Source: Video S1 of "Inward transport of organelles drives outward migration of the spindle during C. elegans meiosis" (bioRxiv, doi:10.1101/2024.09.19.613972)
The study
The authors film oocytes and newly fertilised meiotic embryos inside living, anaesthetised C. elegans hermaphrodites, and test how kinesin-1, its adapter KCA-1 and organelle transport relate to the position of the meiosis I spindle.

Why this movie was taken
It follows the kinesin adapter and yolk granules together in a strain with tagged proteins and no stated depletion. Left panel: KCA-1::AID::GFP, tagged at its own gene (greyscale). Right panel: yolk granules marked by the yolk protein VIT-2 (cyan), with mKate::tubulin (spindle) and mCherry::PH (plasma membrane) both in red. The caption says VIT-2::Halo, whereas the frame label says VIT-2::GFP; Halo is more likely, since KCA-1 carries GFP. Spinning disk confocal, single focal plane, focus adjusted by hand; image pairs 5 s apart. The printed clock (min:s) runs from 00:00 to 24:55 and starts at the first frame. Scale bar 10 µm.

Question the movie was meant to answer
Where are KCA-1 and the yolk granules relative to each other and to the spindle around ovulation and meiosis I, and does this change over time?

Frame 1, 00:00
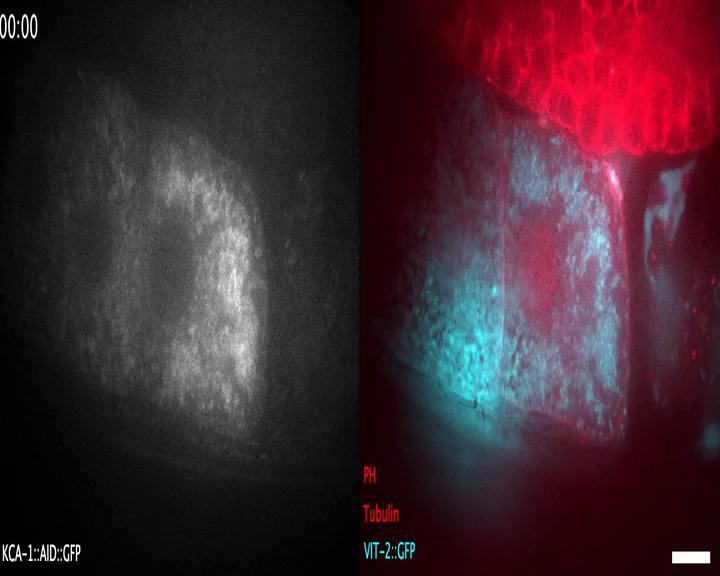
These are living oocytes queued in the proximal gonad of a *C. elegans* hermaphrodite, with the honeycomb membranes of the germline alongside. Normally the oldest oocyte matures, breaks down its nucleus, is ovulated into the spermatheca and fertilised. Its acentriolar meiosis I spindle must reach the cortex so that discarded chromosomes leave in a small polar body. Earlier work implicates kinesin-1 and KCA-1 in this migration; kinesin-1 also moves yolk granules, endocytic stores of vitellogenin taken up from the body cavity. The movie asks whether KCA-1 rides on yolk, and how both are arranged around the spindle.

The fuller oocyte, probably the –1 oocyte facing the spermatheca, seems to be at or near nuclear envelope breakdown: tubulin fills a diffuse central zone that excludes yolk and KCA-1, as when soluble tubulin gathers in the former nuclear space. No spindle is resolved, and the cell is still angular and unovulated. KCA-1 forms coarse patches that broadly match the yolk, densest between the nuclear region and the presumed spermathecal side, which suggests shared organelles but cannot prove it at this resolution. Yolk still comes close to the membrane. The younger neighbour has dimmer KCA-1 despite abundant yolk, so KCA-1 may accumulate or be recruited as oocytes mature, although focus could contribute.

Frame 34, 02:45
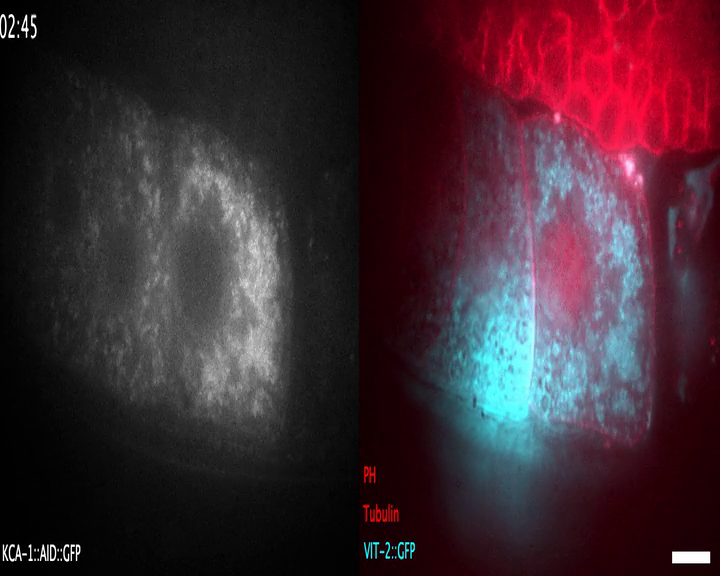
The older oocyte remains in the transition from prophase arrest to spindle assembly. Tubulin in its former nuclear region becomes more concentrated and distinct over the first minute or two, while yolk and KCA-1 stay outside. The younger oocyte shows no comparable tubulin-rich centre, which supports nuclear envelope breakdown in the older cell. Soluble tubulin is probably gathering there before acentriolar microtubules organise, since no bipolar spindle is resolved yet, though focus may add to the contrast.

KCA-1 still broadly follows the yolk-rich cytoplasm and remains densest toward the presumed spermatheca. Yolk still reaches close to the membrane, so neither has visibly packed inward. The younger oocyte now shows clear KCA-1 puncta around its own nucleus, so its earlier faintness was partly focus; its signal is still weaker.

Both oocytes shift several micrometres past the neighbouring germline, toward the presumed spermatheca, perhaps through sheath contraction or slight movement of the worm. The older cell stays angular and has not been ovulated.

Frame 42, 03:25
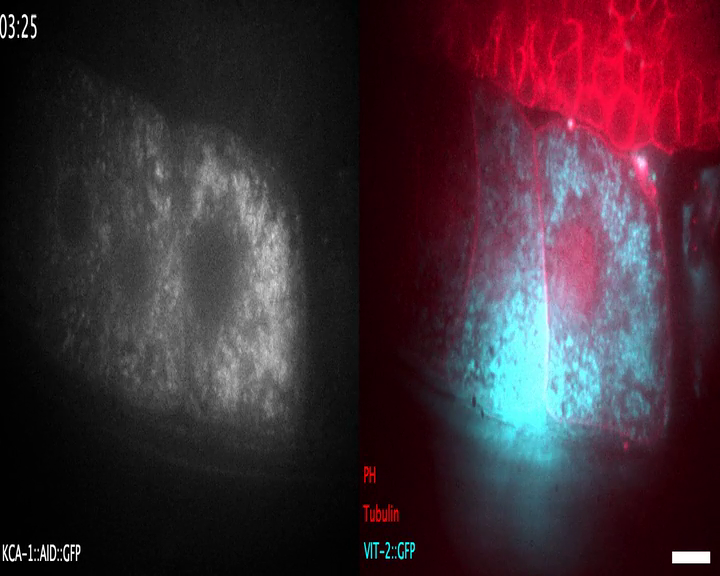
The older oocyte is still organising its former nuclear region rather than moving a finished spindle. Tubulin there becomes only slightly more sharply bounded, with no resolved fibres or poles, fitting soluble tubulin collecting before microtubules assemble; focus could explain part of this. The zone keeps its off-centre position near the younger oocyte, so no migration is evident. KCA-1 and yolk remain excluded from it and share the surrounding cytoplasm, reaching close to the membrane.

Yolk signal brightens in the older cell beside the shared membrane, without a matching KCA-1 increase. Because haze extends beyond the oocytes, changing focus or out-of-focus light probably explains this better than yolk transport.

A third, still younger oocyte now shows a faint KCA-1-channel rim around its dark nucleus, perhaps marking an intact envelope or perinuclear organelles. Oocytes, germline and neighbouring tissue shift together by a few micrometres, indicating worm or stage movement rather than ovulation.

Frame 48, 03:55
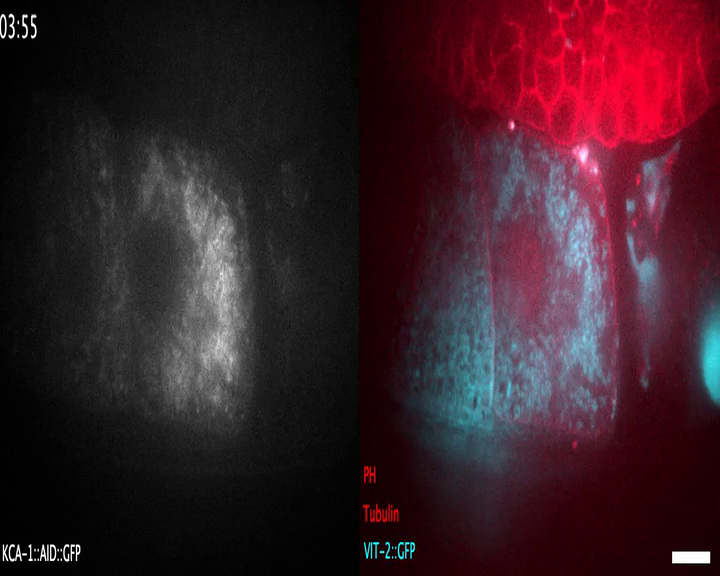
The older oocyte is still unovulated and at the spindle-assembly transition. Its tubulin-rich former nuclear region keeps its place near the younger oocyte and still excludes KCA-1 and yolk. The region holds steady to 03:50, then looks dimmer and softer at 03:55, when the field is re-centred in a single 5 s step and focus probably shifts too, so this is not evidence that tubulin disperses.

The intense yolk haze over the shared membrane largely vanishes in that same step, far too fast for granule transport, supporting the earlier view that it was out-of-focus light. KCA-1 in the younger oocyte also fades abruptly, so focus or uneven illumination contributes to the contrast between the two cells, weakening the case for accumulation with maturation. Within the older oocyte, KCA-1 remains strongest in the yolk-rich cytoplasm toward the presumed spermatheca.

A folded, yolk-positive structure is now better exposed beyond that oocyte, possibly spermathecal tissue or yolk-containing body-cavity fluid around it. The oocyte has not entered it.

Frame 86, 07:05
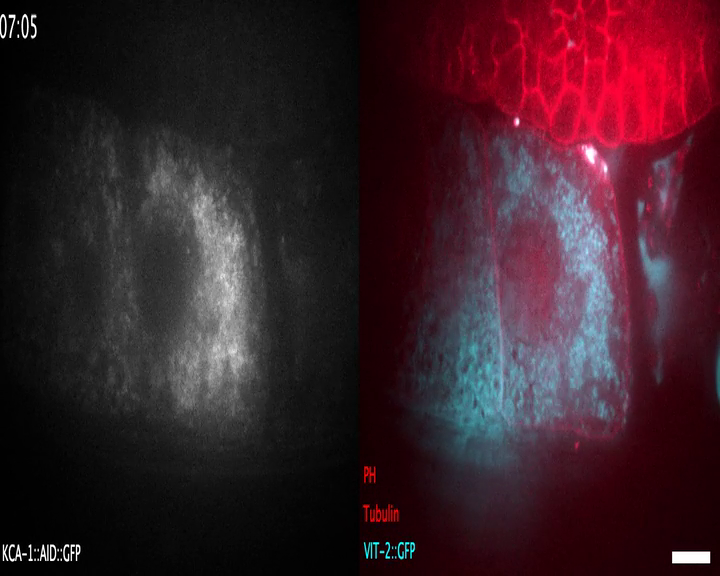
The older oocyte is still in the early spindle-assembly phase, and no spindle or ovulation is visible. Tubulin stays concentrated in the former nuclear region beside the younger oocyte. Its clearer outline by about 05:30 supports the view that the softening at 03:55 was focus. Three minutes on, no fibres or poles are resolved and the region has not moved toward any cortex, so spindle migration cannot yet be judged.

The organelle-poor area is wider than the tubulin-rich core, with a paler margin toward the presumed spermatheca that excludes both yolk and KCA-1. Organelles may be held back from more than the nuclear space, although a tilted optical section could look the same. Around it, yolk and KCA-1 still share a dense crescent, and scattered granules remain near the plasma membrane, so neither has clearly packed inward.

KCA-1 also becomes easier to see around the younger oocyte's dark nucleus, probably through focus. The oocytes and the folded yolk-positive tissue drift together, which argues against entry into the spermatheca.

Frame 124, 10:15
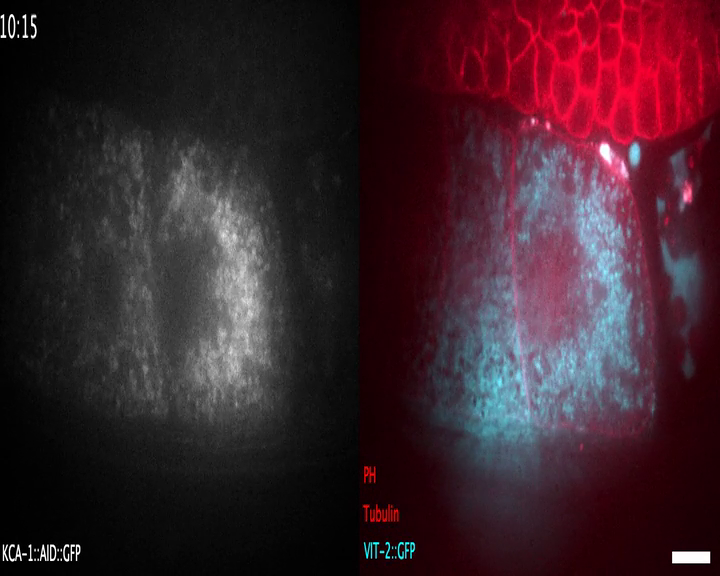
The older oocyte now begins to pack its yolk inward, before any ovulation. At the spermathecal-side edge the dense yolk border draws back steadily, from about 3.5 µm from the plasma membrane near 07:00 to about 5.5 µm at 10:00, and the KCA-1 border retreats with it, from about 5 to nearly 7 µm. The change is gradual over minutes, without a jump that would suggest refocusing, so organelle transport explains it well; scattered granules still occupy the gap. In other *C. elegans* oocytes kinesin-1 with KCA-1 carries yolk inward (PMC12598504), but this movie does not test the motor.

Yolk also closes in around the former nuclear region. The paler, organelle-poor margin on that side shrinks to a small pocket by about 09:10 and is narrower still at 10:15, with KCA-1 following the yolk at the scale of coarse granules. The tubulin-rich core stays beside the younger oocyte and blurs slightly, with no fibres, poles or migration.

KCA-1 shows more clearly in the younger oocyte, supporting a focus contribution to its earlier dimness. Oocytes, germline and folded yolk-positive tissue drift together by several micrometres, so this is not ovulation.

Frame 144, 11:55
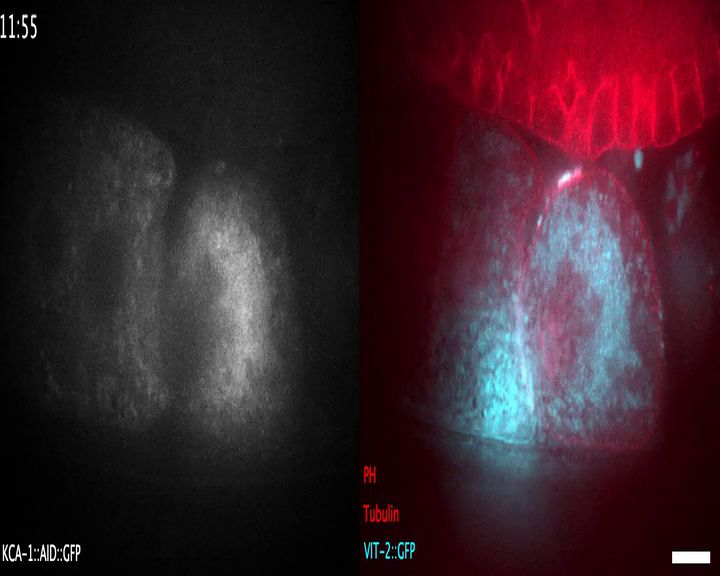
The older oocyte is now rounding up and its microtubules are condensing into a first spindle structure. Its angular corner against the germline becomes a smooth dome, and by 11:55 a cleft opens there between it and the younger oocyte. Most of this follows the focus shift at about 10:40, when the germline honeycomb changes to a different section, so focus alone is an unlikely cause. In *C. elegans*, such cortical rearrangement normally follows nuclear envelope breakdown and precedes ovulation; actomyosin tension and sheath contraction may both contribute. The cell has not entered the spermatheca.

The diffuse tubulin zone contracts by 11:40–11:55 into a brighter patch roughly 8–10 µm across, with ragged, ring-like bright edges. It lies about 7 µm (centre) from the membrane shared with the younger oocyte. This resembles the cage-like microtubule array that forms around the chromosomes after envelope breakdown in other *C. elegans* oocytes (PMC7328010). No poles or migration are resolved.

Yolk and KCA-1 continue to pack inward: the dense yolk border now lies about 7 µm from the spermathecal-side membrane and the KCA-1 border about 8 µm, leaving a yolk-poor cortical band with sparse granules.

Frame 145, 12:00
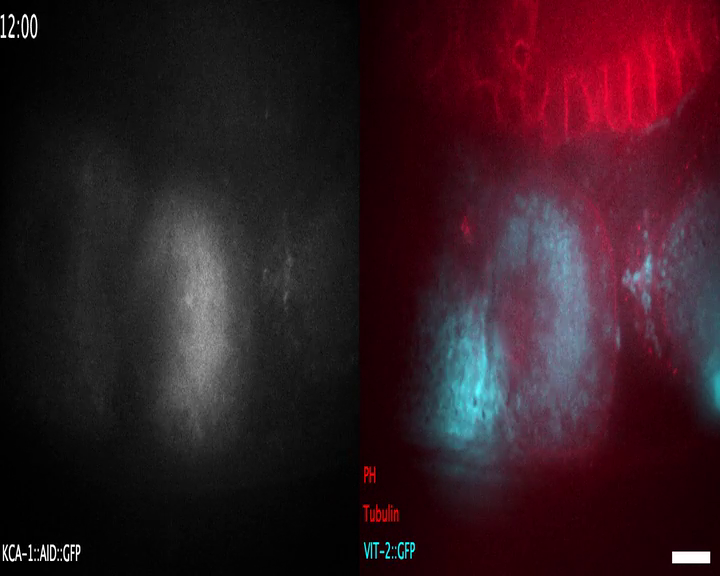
The older oocyte is still unovulated, and no biological step can be read from this single 5 s interval because the field is re-centred and the focal plane changes. The apical cleft is no longer resolved, but that does not mean it was lost. The tubulin patch is much fainter in this section but can still be made out beside the younger oocyte, so the assembling microtubules have not dispersed. No poles or migration are visible.

The yolk mass remains set back from the spermathecal-side membrane in this different section, with only a few granules in the gap. KCA-1 fills the same broad crescent and is likewise weak at that edge. Inward packing is therefore less likely to be an artefact of one focal plane.

The new view exposes a rounded, yolk-filled body beyond the narrow yolk-positive tissue, probably an earlier embryo in the uterus. That would make the intervening tissue the closed spermatheca, supporting the earlier orientation; its small membrane- or tubulin-positive spots could be sperm, but this is a guess.

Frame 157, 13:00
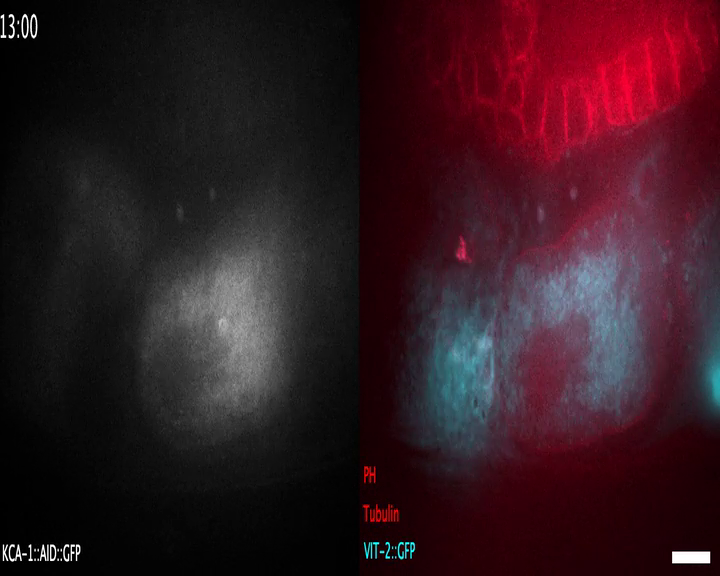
Ovulation appears to be starting. For about 20 s the older oocyte barely changes. From about 12:30 the part of the cell away from the germline bulges toward the presumed spermatheca, and by 12:50 its dome has flattened. By 13:00 yolk and KCA-1 extend along an arm of cytoplasm at the corner nearest the germline, under a membrane slanting toward the spermathecal side. The folded yolk-positive tissue, still distinct at 12:40, fades at 12:50 and is no longer recognisable at 13:00, as if the spermatheca were opening or being drawn over the oocyte. Focus changes too, but the neighbouring germline stays nearly in place, so worm drift alone cannot explain the reshaping. In other *C. elegans* ovulations, sheath contraction and distal spermathecal dilation drive this step; probably both act here. Complete entry is not visible.

Despite this deformation, KCA-1 and yolk still share the surrounding cytoplasm, their granule-scale patterns still match, and both avoid the tubulin-rich zone near the younger oocyte. KCA-1 is therefore probably still on the yolk as the oocyte leaves the gonad arm. A yolk-poor cortical band persists. The assembling microtubules stay faintly visible as a patch until about 12:40, then fade as the section changes, so spindle position cannot be judged.

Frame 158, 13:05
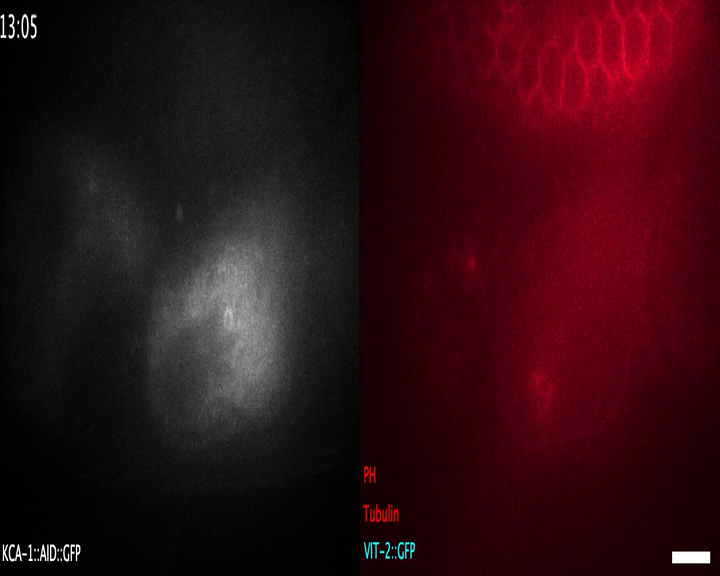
The older oocyte's microtubules are now seen as a bright, compact, three-lobed patch about 4–5 µm across, smaller than the 8–10 µm array present before ovulation began. This is probably the prometaphase spindle: in other *C. elegans* oocytes a cage of microtubules draws in to a multipolar spindle before two poles form (PMC7328010). Its sudden sharpness in 5 s is best explained by a change of focal plane, since the germline honeycomb is cut differently too, so this does not time the step. The patch lies off-centre, in the end toward the younger oocyte, with its edge about 3.5 µm from the nearest visible membrane, on the side away from the germline. It may thus already be near the cortex, although depth is unknown.

KCA-1 still surrounds this region in a dense crescent on the spermathecal side and is not visibly enriched on the tubulin patch. Its outline changes little, so the oocyte makes no clear further advance into the spermatheca.

VIT-2 signal disappears from both oocytes and the neighbouring embryo at once while KCA-1 persists, so the yolk channel was almost certainly not recorded here; yolk has not been lost or dispersed.

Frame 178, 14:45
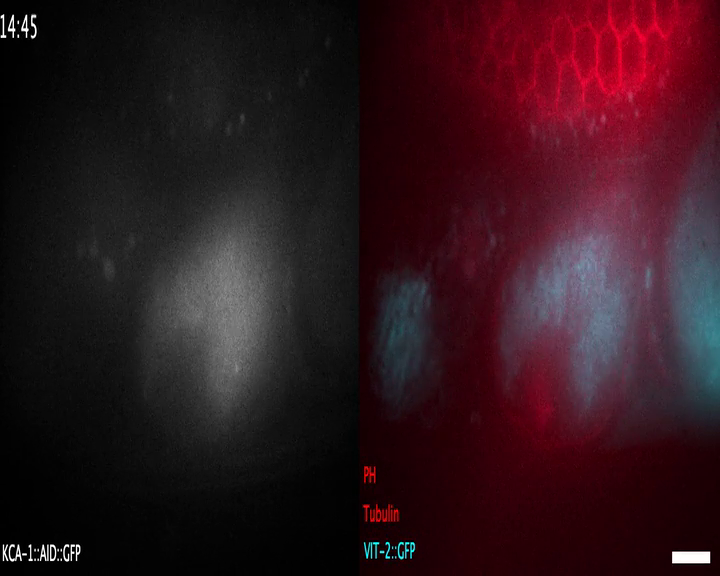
The older oocyte has probably passed into the spermatheca, or nearly so. By 13:20 it is a smooth oval beside the yolk-filled embryo, with a gap between it and the younger oocyte. The gap then widens slowly to 14:45 as the younger oocyte's yolk mass shrinks and recedes by several micrometres, while the older cell and germline barely move. Sheath relaxation could withdraw the younger cell, although it may also be leaving the focal plane. No spermathecal wall is resolved, so complete entry remains an inference.

The compact tubulin patch, probably the prometaphase spindle, ends up slightly nearer the cortex. Its centre lies about 6.5 µm from the nearest visible membrane at 13:10 and about 4.5 µm at 14:45, when its edge is 2–3 µm away. That fits the last part of an outward migration, but a 2 µm change in one focal plane could also come from the cell reshaping or rolling. The patch stays three-lobed to about 14:10, then softens, probably through focus; two poles are not resolved.

VIT-2 is back by 13:20, confirming a missed channel at 13:05. Yolk and KCA-1 form the same arch around this bay on the side toward the younger oocyte, KCA-1 shows no enrichment on the spindle, and a yolk-poor rim persists.

Spots near the germline and in the gap appear in both channels, so they may be autofluorescent granules rather than KCA-1 on yolk.

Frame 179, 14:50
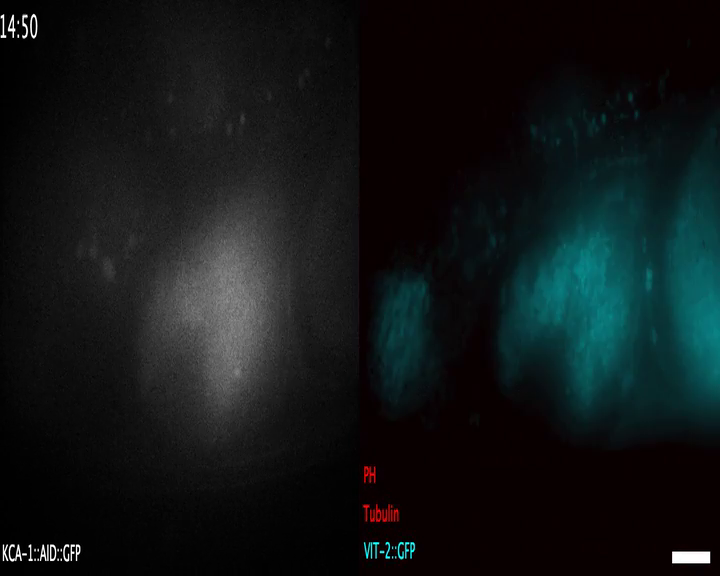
The older oocyte shows no biological change in these 5 s. The tubulin and PH signals vanish everywhere at once, including the neighbouring germline membranes, while KCA-1 and yolk keep their positions. The red channel was almost certainly not recorded, so neither spindle disassembly nor membrane loss can be inferred, and spindle position cannot be judged here.

Without tubulin overlaid, VIT-2 still forms an arch around a dark bay on the side toward the younger oocyte, and KCA-1 shows a matching hollow. Yolk is therefore genuinely sparse there rather than masked by the tubulin signal. Toward the older embryo, the dense yolk mass is bordered by a dimmer zone with diffuse VIT-2 signal; this fits inward packing, although out-of-focus yolk probably contributes to the haze.

The spots near the germline persist in both the KCA-1 and VIT-2 channels, so they do not depend on red signal; autofluorescence remains plausible. A bright VIT-2 spot between oocyte and embryo has no clear KCA-1 counterpart and may be extracellular yolk.

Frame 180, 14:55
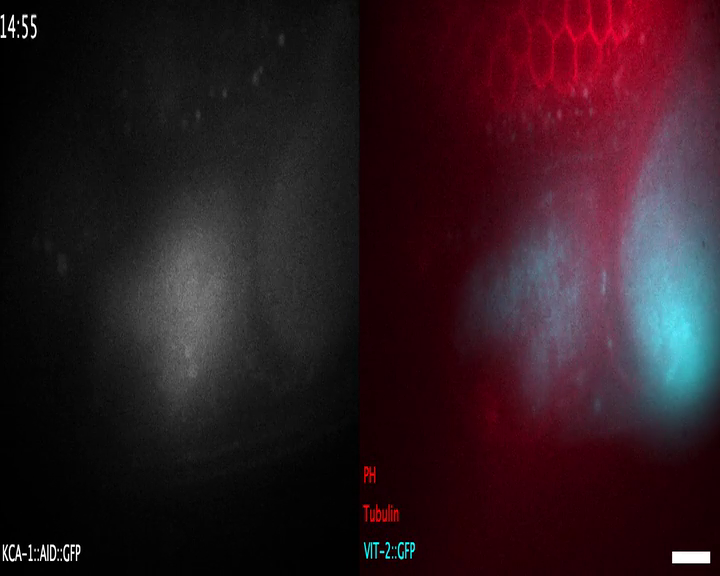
The older oocyte makes no resolvable advance in these 5 s. The oocyte, embryo, germline granules and the yolk spot between the two cells all shift together by about 12 µm, so the field was re-centred and no cell moved. The younger oocyte is lost because it falls outside the new view, not because it withdrew further.

Tubulin and PH signals return everywhere, confirming a missed channel at 14:50. A faint, blurred tubulin- or PH-positive patch lies near the lower end of the oocyte's yolk-poor bay. It could be the out-of-focus spindle, but without poles or a visible cell edge, its position relative to the cortex cannot be judged.

KCA-1 still broadly matches the oocyte's central yolk mass, although the bay is less distinct, probably through focus. The neighbouring embryo is rich in VIT-2 yet shows only weak, diffuse KCA-1, so yolk abundance alone does not predict KCA-1 signal. KCA-1 may decline or leave yolk after meiosis, though depth and uneven illumination could contribute.

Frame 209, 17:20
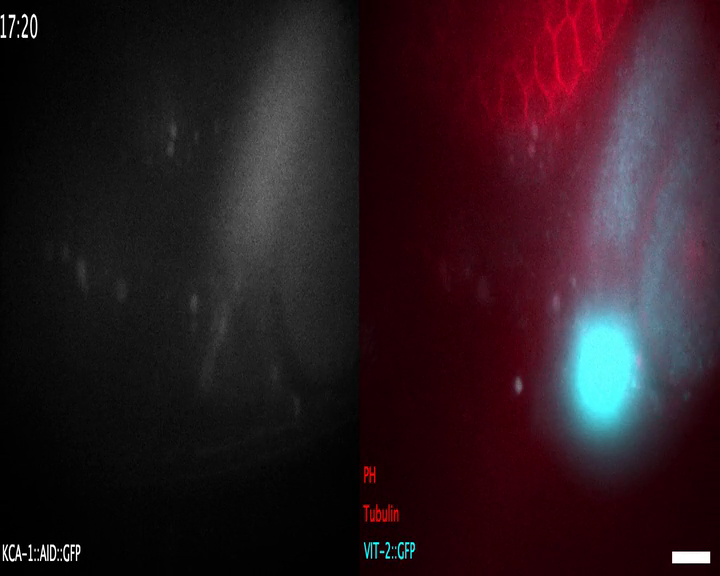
The ovulated cell now appears to be squeezing out of the presumed spermatheca into the uterus. Until about 16:10 it mostly changes shape, becoming a slanted oval. From 16:30 it elongates and its KCA-1 mass slides roughly 20 µm alongside the older embryo in 50 s, while the germline moves far less, so drift cannot explain it. Spermathecal contraction probably drives this, although no valve or wall is resolved.

KCA-1 and yolk travel together as a central mass. By 16:30–16:55 the trailing end is a yolk-poor, tubulin- or PH-positive zone within a faint membrane outline, so organelle exclusion persists there. No bipolar spindle is resolved, and this end is no longer identifiable at 17:20. The view is too blurred to tell whether KCA-1 is still on individual granules.

An intense VIT-2 body without matching KCA-1 comes into view beside the trailing end by 16:55, probably body-cavity yolk or a yolk-filled coelomocyte. Its blurred light may have inflated the embryo's earlier brightness; the embryo's VIT-2 now looks similar to the younger cell's, yet its KCA-1 remains weaker.

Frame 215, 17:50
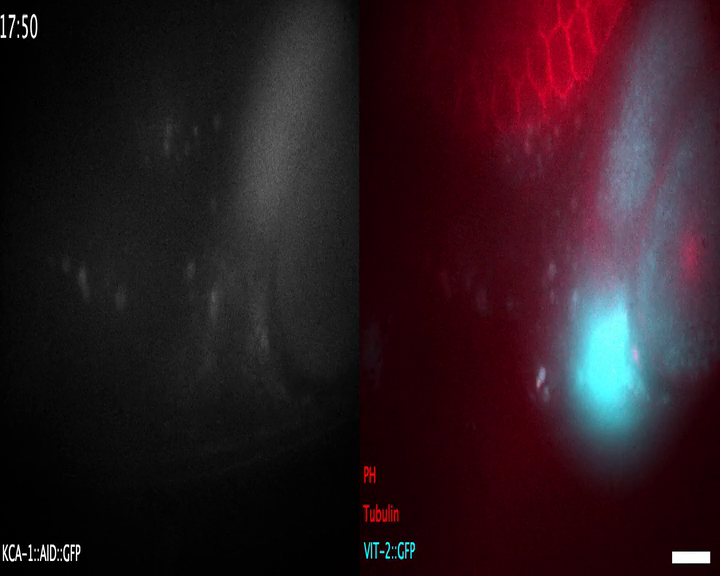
The ovulated cell probably continues out of the presumed spermatheca, but more slowly. The trailing edge of its VIT-2 mass recedes by roughly 6–7 µm in 30 s and the trailing end of its KCA-1 signal recedes with it, while the germline and older embryo shift much less. A change in focus could add to this. A hazy tubulin- or PH-positive, yolk-poor region remains behind the mass, which fits continued organelle exclusion, but no meiotic spindle can be identified there.

The compact tubulin patch belongs to the older embryo. It is faint at 17:20, sharp at 17:30, then blurs and partly recovers, so it is moving through focus rather than assembling and disassembling. It may be a spindle or centrosomal array.

The intense VIT-2 body stays behind and its embryo-facing side flattens, suggesting soft, extracellular or coelomocyte yolk pressed by tissue. Its near absence from the KCA-1 channel supports the VIT-2::Halo caption. Faint strands in that channel near the trailing end may be spermathecal or uterine tissue, possibly autofluorescent.

